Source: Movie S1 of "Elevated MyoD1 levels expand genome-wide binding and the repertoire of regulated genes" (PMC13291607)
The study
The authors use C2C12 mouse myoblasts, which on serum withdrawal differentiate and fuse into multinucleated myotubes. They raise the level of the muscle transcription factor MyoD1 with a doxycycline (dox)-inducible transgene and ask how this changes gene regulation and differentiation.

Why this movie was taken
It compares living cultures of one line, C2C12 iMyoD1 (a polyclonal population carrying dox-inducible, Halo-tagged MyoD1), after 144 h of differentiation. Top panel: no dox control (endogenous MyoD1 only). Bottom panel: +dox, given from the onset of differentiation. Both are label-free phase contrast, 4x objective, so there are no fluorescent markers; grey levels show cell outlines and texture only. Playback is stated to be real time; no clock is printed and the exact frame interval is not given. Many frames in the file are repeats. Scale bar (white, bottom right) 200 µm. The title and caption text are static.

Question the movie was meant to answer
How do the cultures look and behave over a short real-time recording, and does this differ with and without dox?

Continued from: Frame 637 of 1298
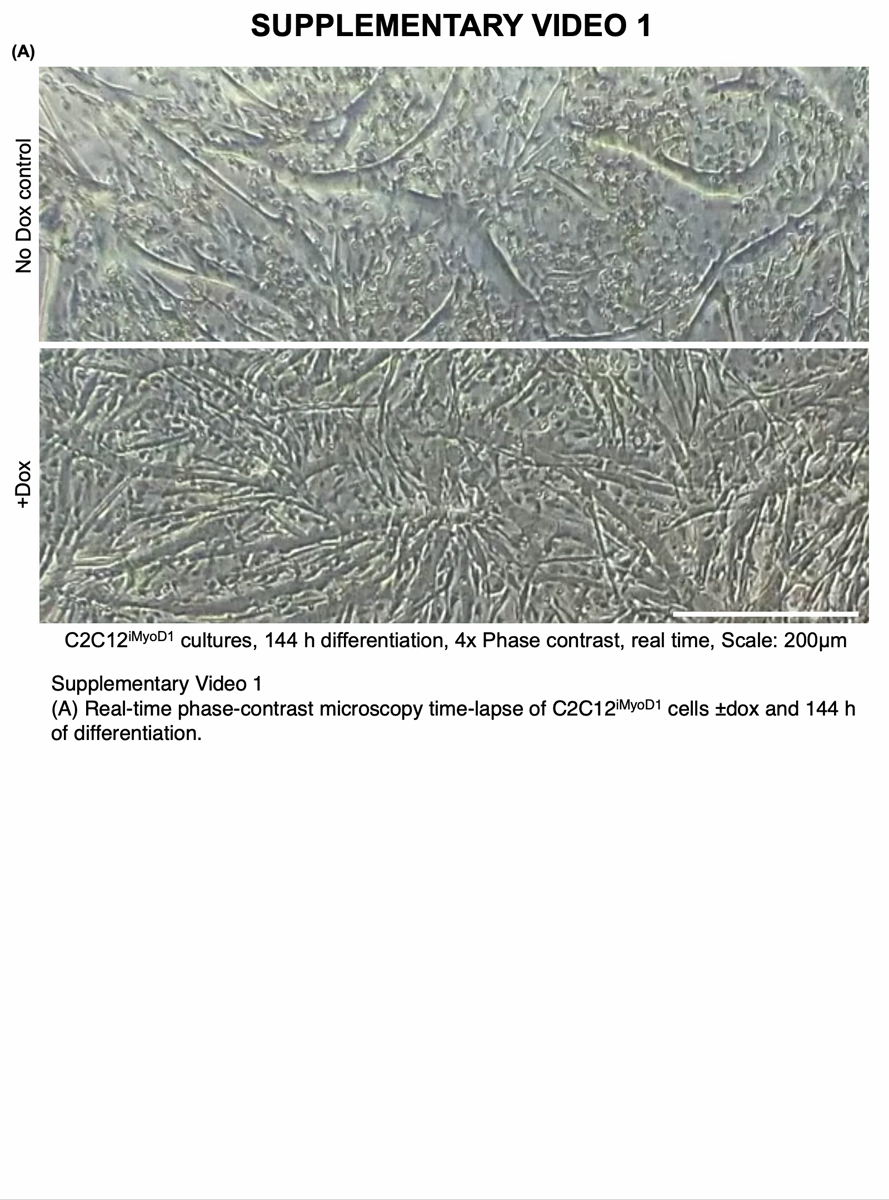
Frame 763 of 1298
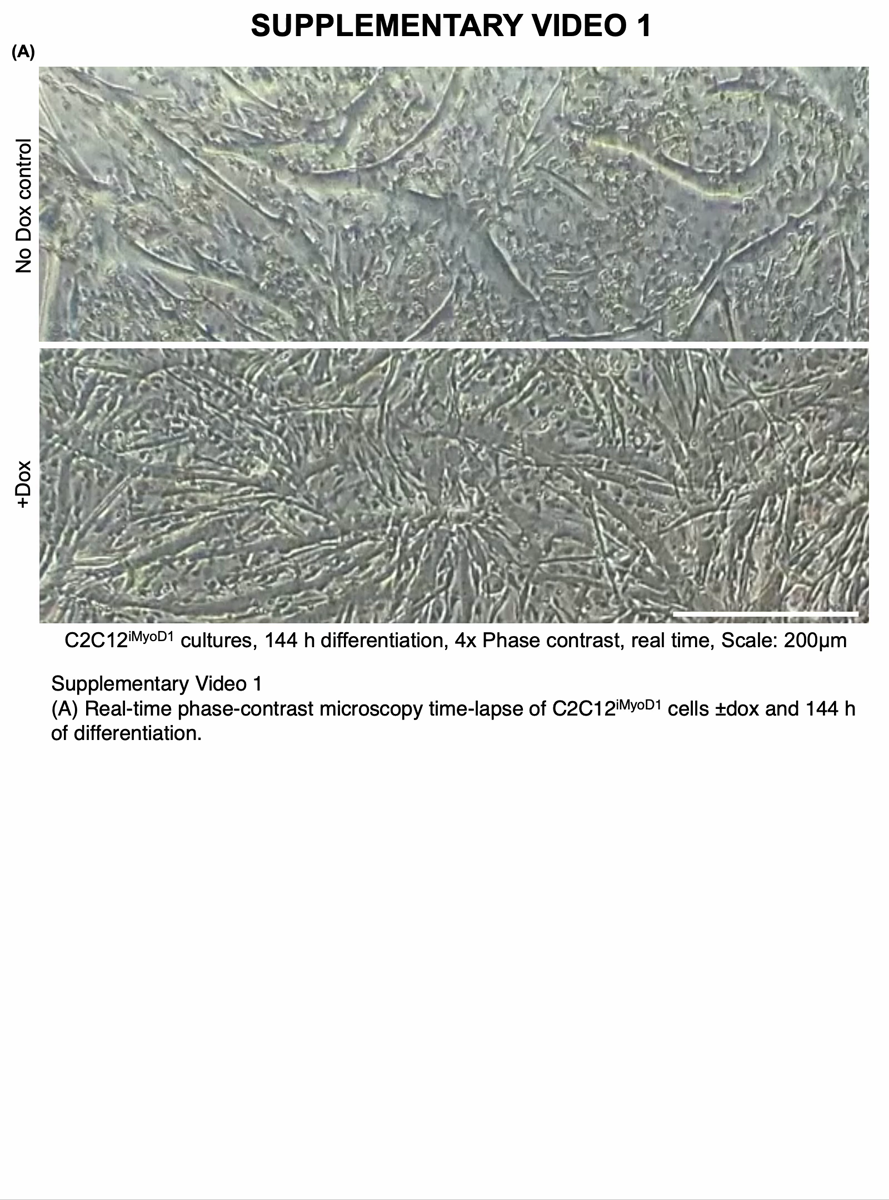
The dox-treated bundles beat about four more times, near frames 670, 700, 721 and 763. The active cells come back to the same resting positions after each beat. At frame 763 the near side is still displaced while the far bundles are almost back at rest, the order of relaxation seen in earlier beats.

Some beats look weaker in the far bundles than in the near ones. This need not mean that fewer cells fire, because the far bundles relax sooner and a brief beat can be sampled after their peak. The control shows nothing comparable: the broad myotubes and the limbs of their branched junction keep their course, and the clusters of rounded cells between them are not dragged. The contrast therefore persists as repeated contraction with dox and mechanical quiet without it.

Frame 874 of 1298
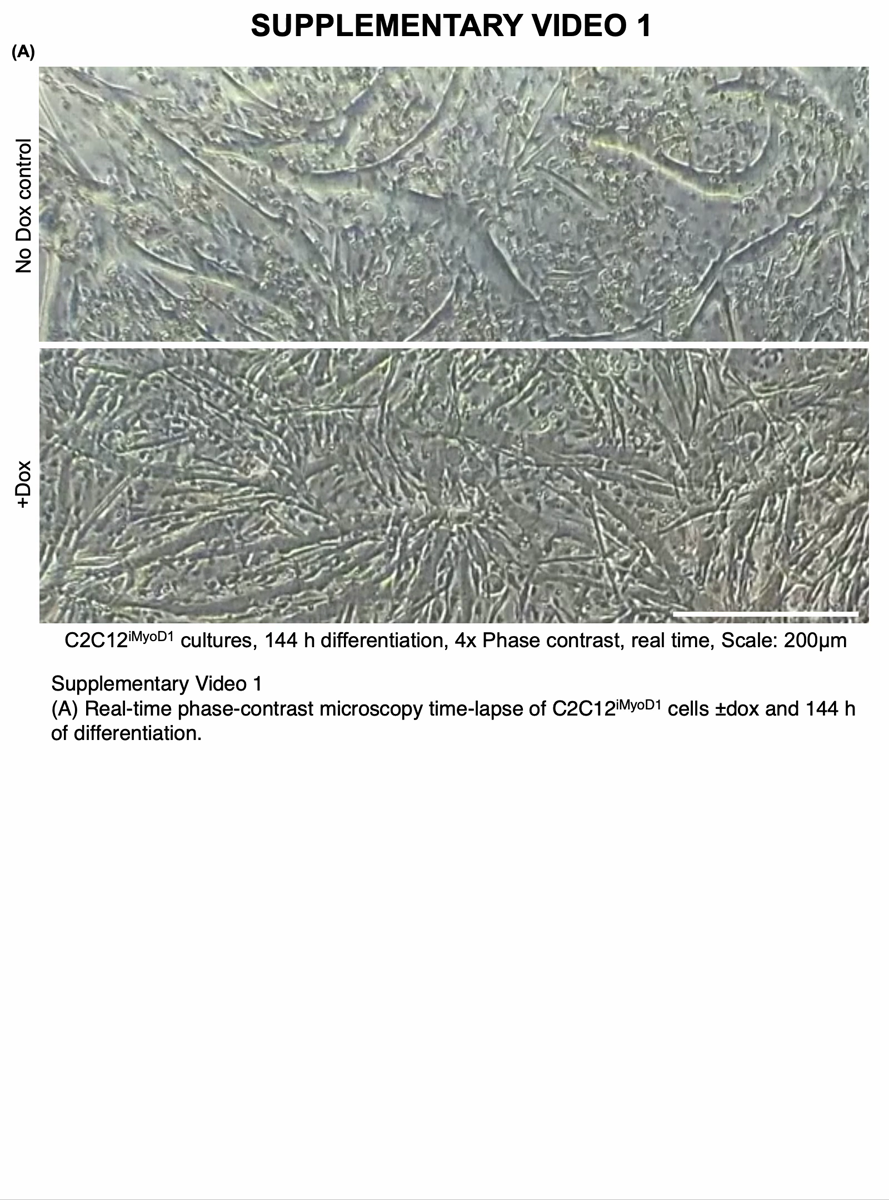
The dox-treated culture makes three more contractions, near frames 790, 823 and 856, and is at rest at frame 874. The thin straight cells that cross between bundles beside the focus shift by only a few tenths of a micrometre during beats, much less than the 1 to 2 µm of the most active bundles. They are being carried slightly, but show no clear shortening of their own.

The contraction is therefore patchy within the aligned culture. Roughly a tenth of the field moves by more than 1 µm per beat, somewhat under half by more than about 0.3 µm, and the rest barely at all. Uneven transgene level in this polyclonal line could leave some cells less mature, but firm adhesion or lack of electrical coupling could also keep them still. Without dox, the broad myotubes and their branched junction keep their outlines.

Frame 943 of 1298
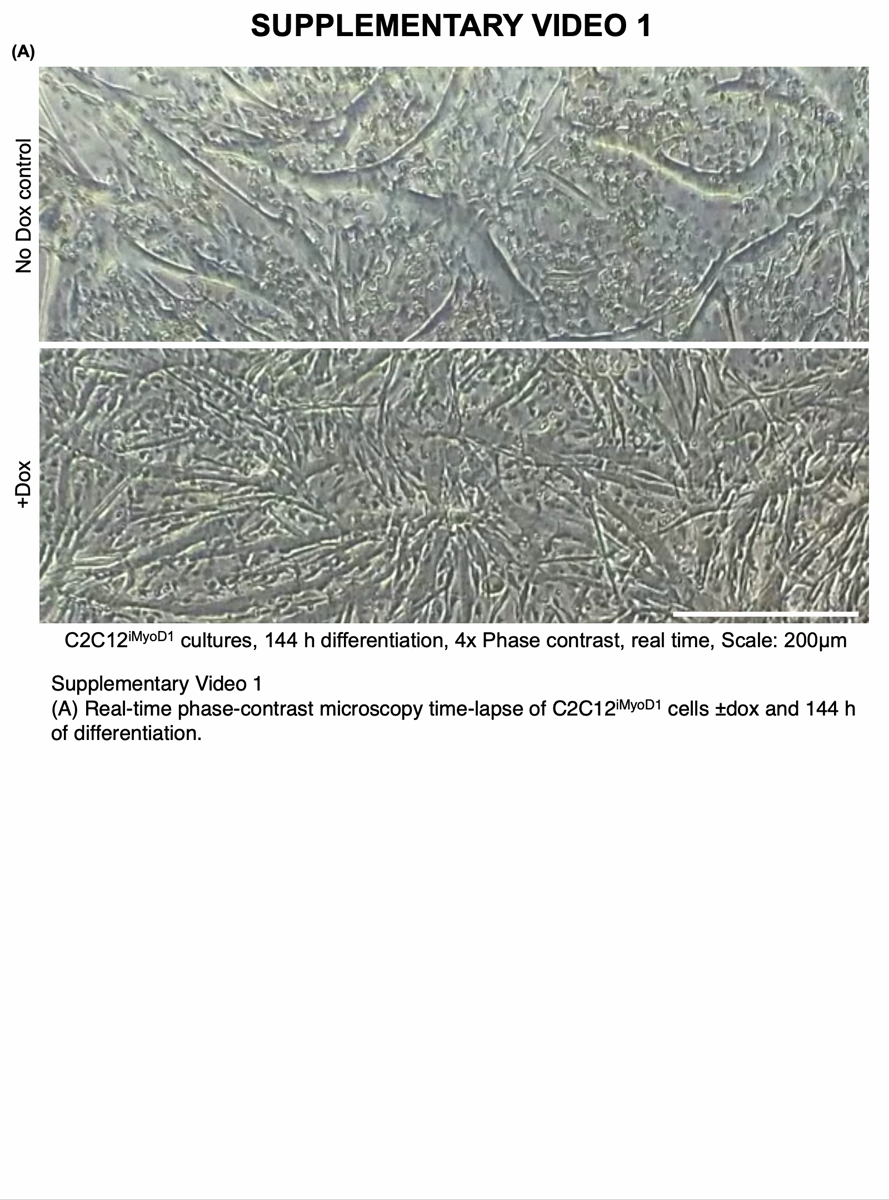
The dox-treated bundles contract near frames 883, 916 and 943, and at frame 943 the near and far groups and the focus are all displaced together. The spacing of about 30 frames is a little steadier here, as if one source is setting the rhythm, although three beats are too few to show a pacemaker.

The joint displacement shows that groups some 500 µm apart remain coupled from beat to beat. Independent cells firing at their own rates would drift out of step. Gap-junction current, a branched syncytium or mechanical coupling remain possible links, and the movie cannot choose between them. The control myotubes and the rounded cells around them stay put.

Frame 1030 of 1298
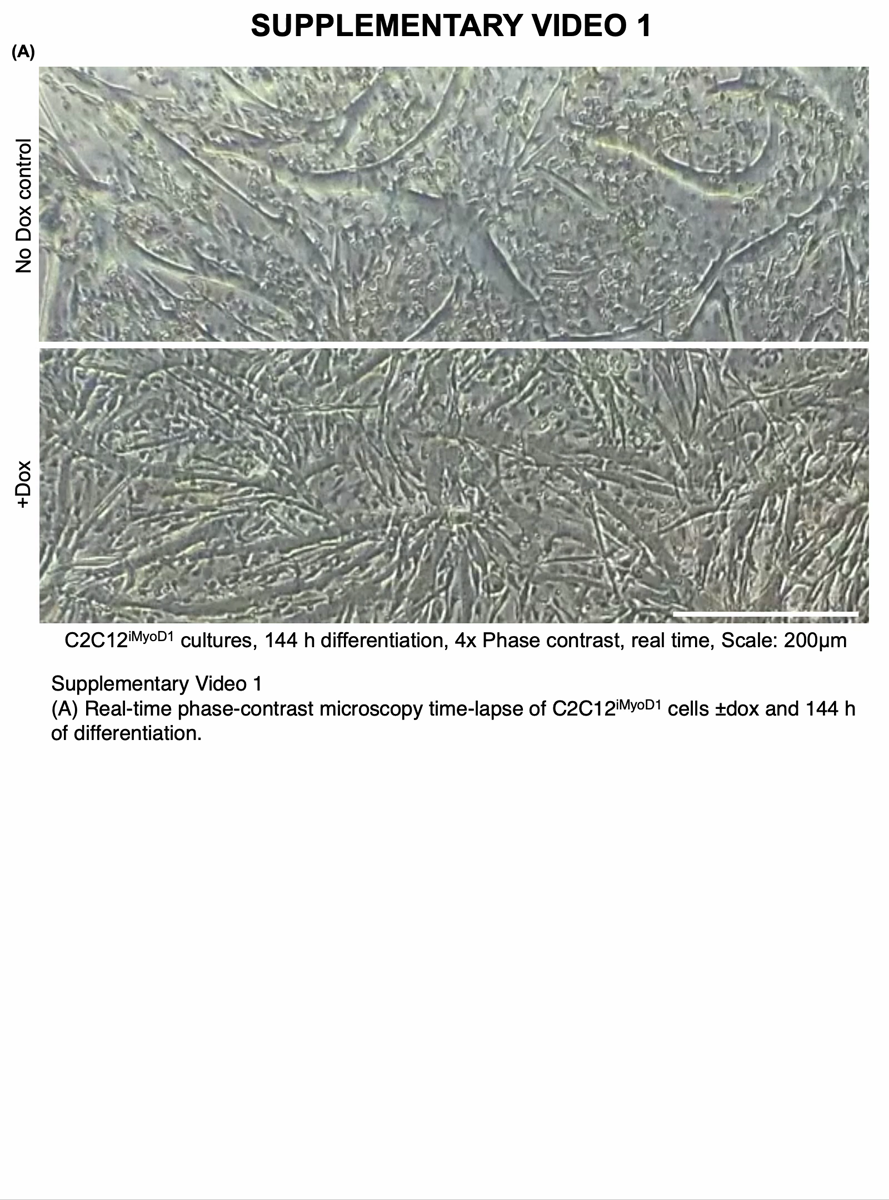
The dox-treated culture beats near frames 988 and 1015 and is back at rest by frame 1030. In the beat near 988 the far bundles reach nearly full displacement while the focus has moved only about half as far, which repeats the far-to-near order.

The scale bar gives the size of the mechanical output. The most active cells move about 2 µm, while local shortening is a few per cent, compensated by stretching next to it. That is small against what a freely shortening muscle fibre can do, so much of the force is probably spent against adhesions and attached neighbours, close to isometric conditions. The control myotubes keep their curvature and branched junction. Repeated synchronous movement of even about half a micrometre should be detectable there, and none is present.

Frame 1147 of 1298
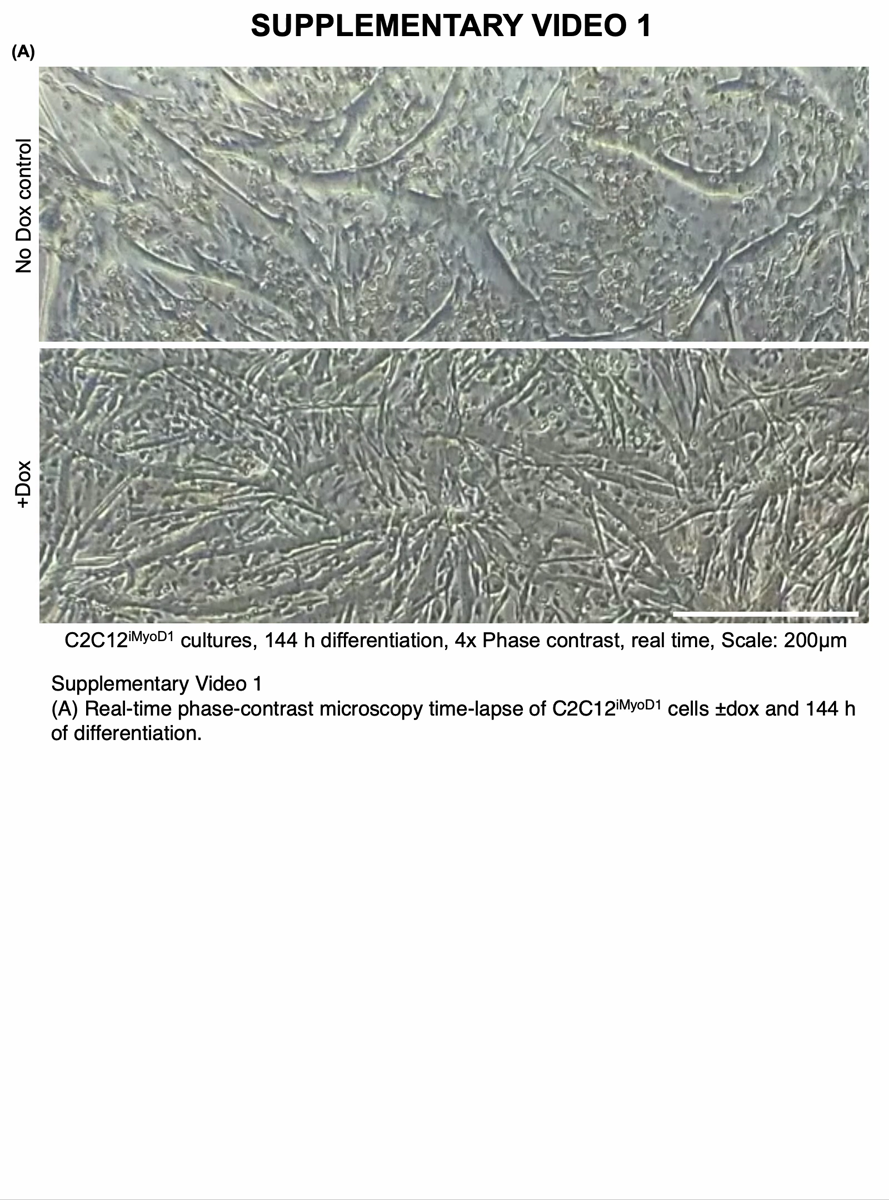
The dox-treated culture makes four more contractions, near frames 1048, 1075, 1120 and 1141, and is contracted at frame 1147. The active bundles move as far as they did early in the recording and settle back to the same rest positions between beats, so neither contractile strength nor attachment has visibly declined.

Keeping this up needs ATP for cross-bridge cycling and calcium pumping, and recovery of the membrane between beats, so the active cells are probably metabolically sound as well as differentiated. Without dox, the broad central myotube keeps its long edge and tapered end, and the small rounded cells beside it are not pulled. The association between extra MyoD1 and spontaneous contraction has held over many beats in this one field.

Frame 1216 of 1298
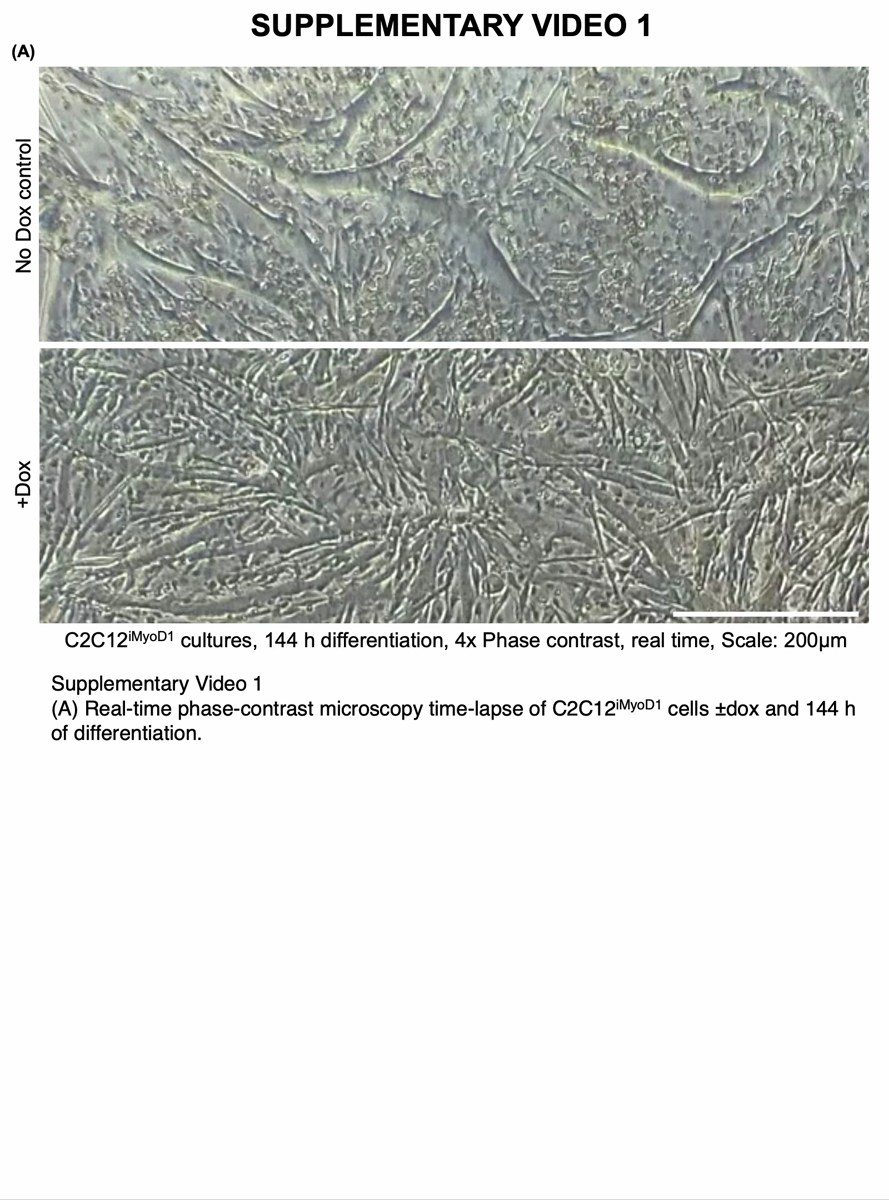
The dox-treated bundles contract near frame 1177, hold for about 20 frames, and relax. At frame 1216 they are slightly displaced again, more on the near side than in the far bundles, which is probably the tail of another brief beat whose peak was missed. The spindle-shaped bundle beside the focus moves less than about 0.3 µm, so it is a quiet island beside active neighbours.

The hold at full displacement shows that a contraction can be sustained briefly, either because several cells fire close together or because activation outlasts a single twitch. Voltage or calcium imaging would be needed to tell these apart. Without dox, the broad myotube and the branched junction hold their outlines, with no pull on adjacent cells.

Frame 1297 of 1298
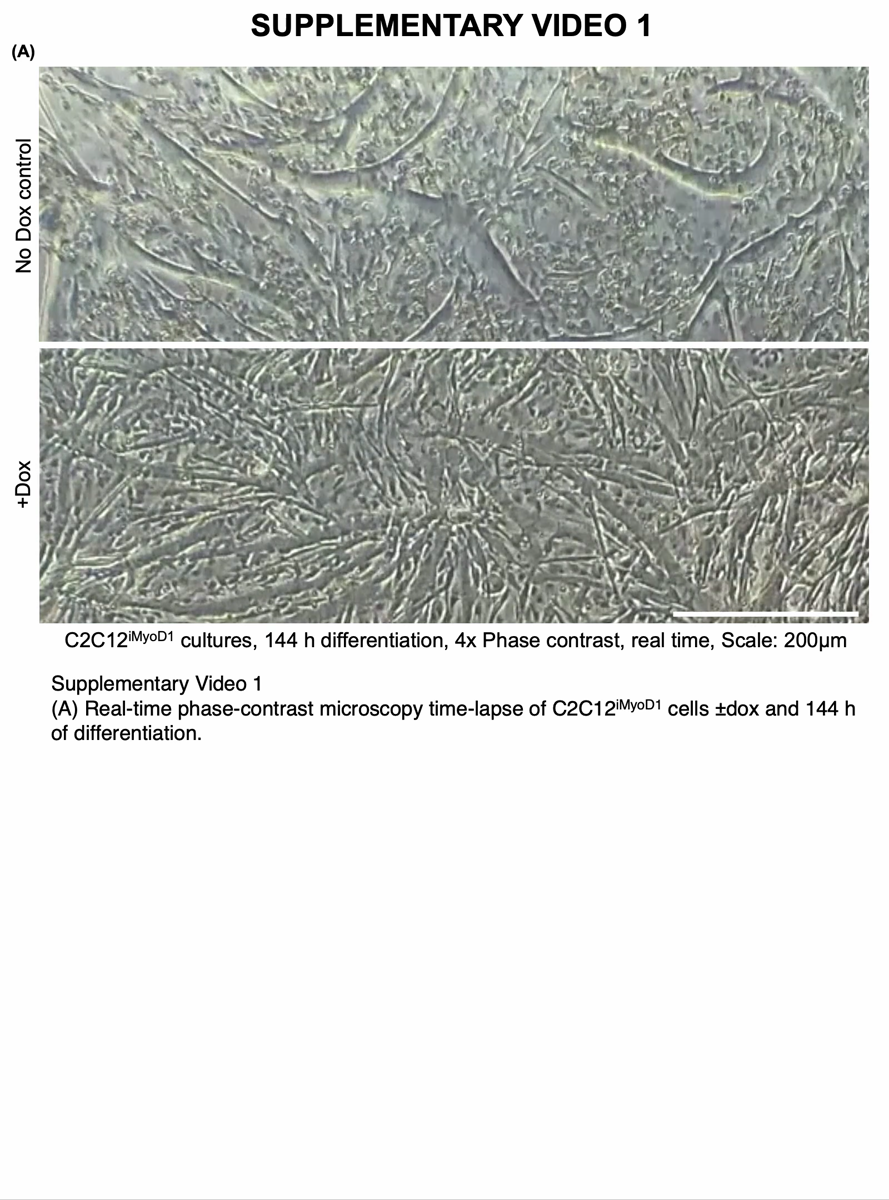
The dox-treated culture beats again near frame 1237, shows the tail of a further brief beat near frame 1282, and is back at rest just before the end. The very last picture returns to the recording's opening view, so its sudden change is a loop and not a final contraction or relaxation. The control's broad myotubes stay still to the end.

The two cultures therefore differ in both structure and function. Without dox, a few broad myotubes lie among many small, apparently unfused cells and do not contract visibly. With extra MyoD1, slender aligned cells fill most of the field and part of them beat together spontaneously. Wider or earlier commitment, followed by faster maturation of myofibrils and calcium handling, would explain both. Counting nuclei and sarcomeres in myosin-positive cells would test maturation, blocking gap junctions would test coupling, and a parental line given dox would show whether the drug alone contributes.

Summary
When serum is withdrawn, C2C12 myoblasts leave the cell cycle. MyoD1, acting with myogenin and MEF2, switches on genes for fusion, sarcomeres and calcium handling. The movie opens after 144 h of this process, so it shows how the finished cultures behave. The no-dox culture has a few broad, smooth-edged myotubes, some curved or branched, among many small rounded or flat cells that are probably unfused. The +dox culture is filled with slender, aligned cells that form bundles and fan out from shared foci.

With dox, several bundles contract spontaneously, about 40 times, from the opening frames to about frame 1282. Each beat begins within about three frames, moves the most active cells about 2 µm, often lasts 10 to 20 frames and relaxes to the same rest position. Beats come about every 33 frames, irregularly. Groups some 500 µm apart beat together, in different directions, with the bundles on the far side of the shared focus slightly ahead. Without dox the myotubes stay still. The last picture loops back to the opening view.

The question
The movie answers the question for this pair of fields: the cultures differ in appearance and in behaviour. With dox, dense, slender, aligned cells beat in synchrony; without dox, sparse broad myotubes do not. Beats can be seen, for example, between frames 196 and 199, and full contraction at frames 475, 943 and 1147 contrasts with rest at 382, 874 and 1030. Control movement in step with these beats is below about 0.2 µm. Rare or very small independent twitches in the control are not excluded.

Spontaneous beating implies working contractile machinery and excitation, so extra MyoD1 probably advances functional maturation, though sarcomeres, calcium and voltage are not seen. Beats per second cannot be given without the frame interval. One field per condition does not show how general the effect is, and there is no dox-treated line without a transgene. In the paper's second movie, five lines carrying other transgenes also move rhythmically with dox at 216 h and not without it, so a contribution of dox itself needs that control.

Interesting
1. Bundles hundreds of micrometres apart beat together, and the far bundles lead the focus and relax first. Excitation may spread through gap junctions, a branched syncytium or mechanical pulling. Confidence is high for the synchrony, moderate for the order and low for the cause. Faster imaging with calcium or voltage dyes, gap-junction blockers and laser cuts between the groups would test it.

2. Beating is patchy: about a tenth of the +dox field moves more than 1 µm, while some aligned bundles barely move. Since the line is polyclonal, the active cells may carry more MyoD1, but adhesion could also hide contraction. Confidence is high for the patchiness and low for the cause. Halo labelling matched to a motion map, with traction-force imaging, would distinguish these.

3. The broad control myotubes are quiet and the slender +dox cells beat, so size does not predict function here. High MyoD1 might commit most cells early, leaving fewer myoblasts to enlarge each myotube while sarcomeres and calcium handling mature sooner. Confidence is high for the contrast and low for the explanation. Electrical pacing of both cultures, alpha-actinin staining and counts of nuclei per myosin-positive cell would test it.

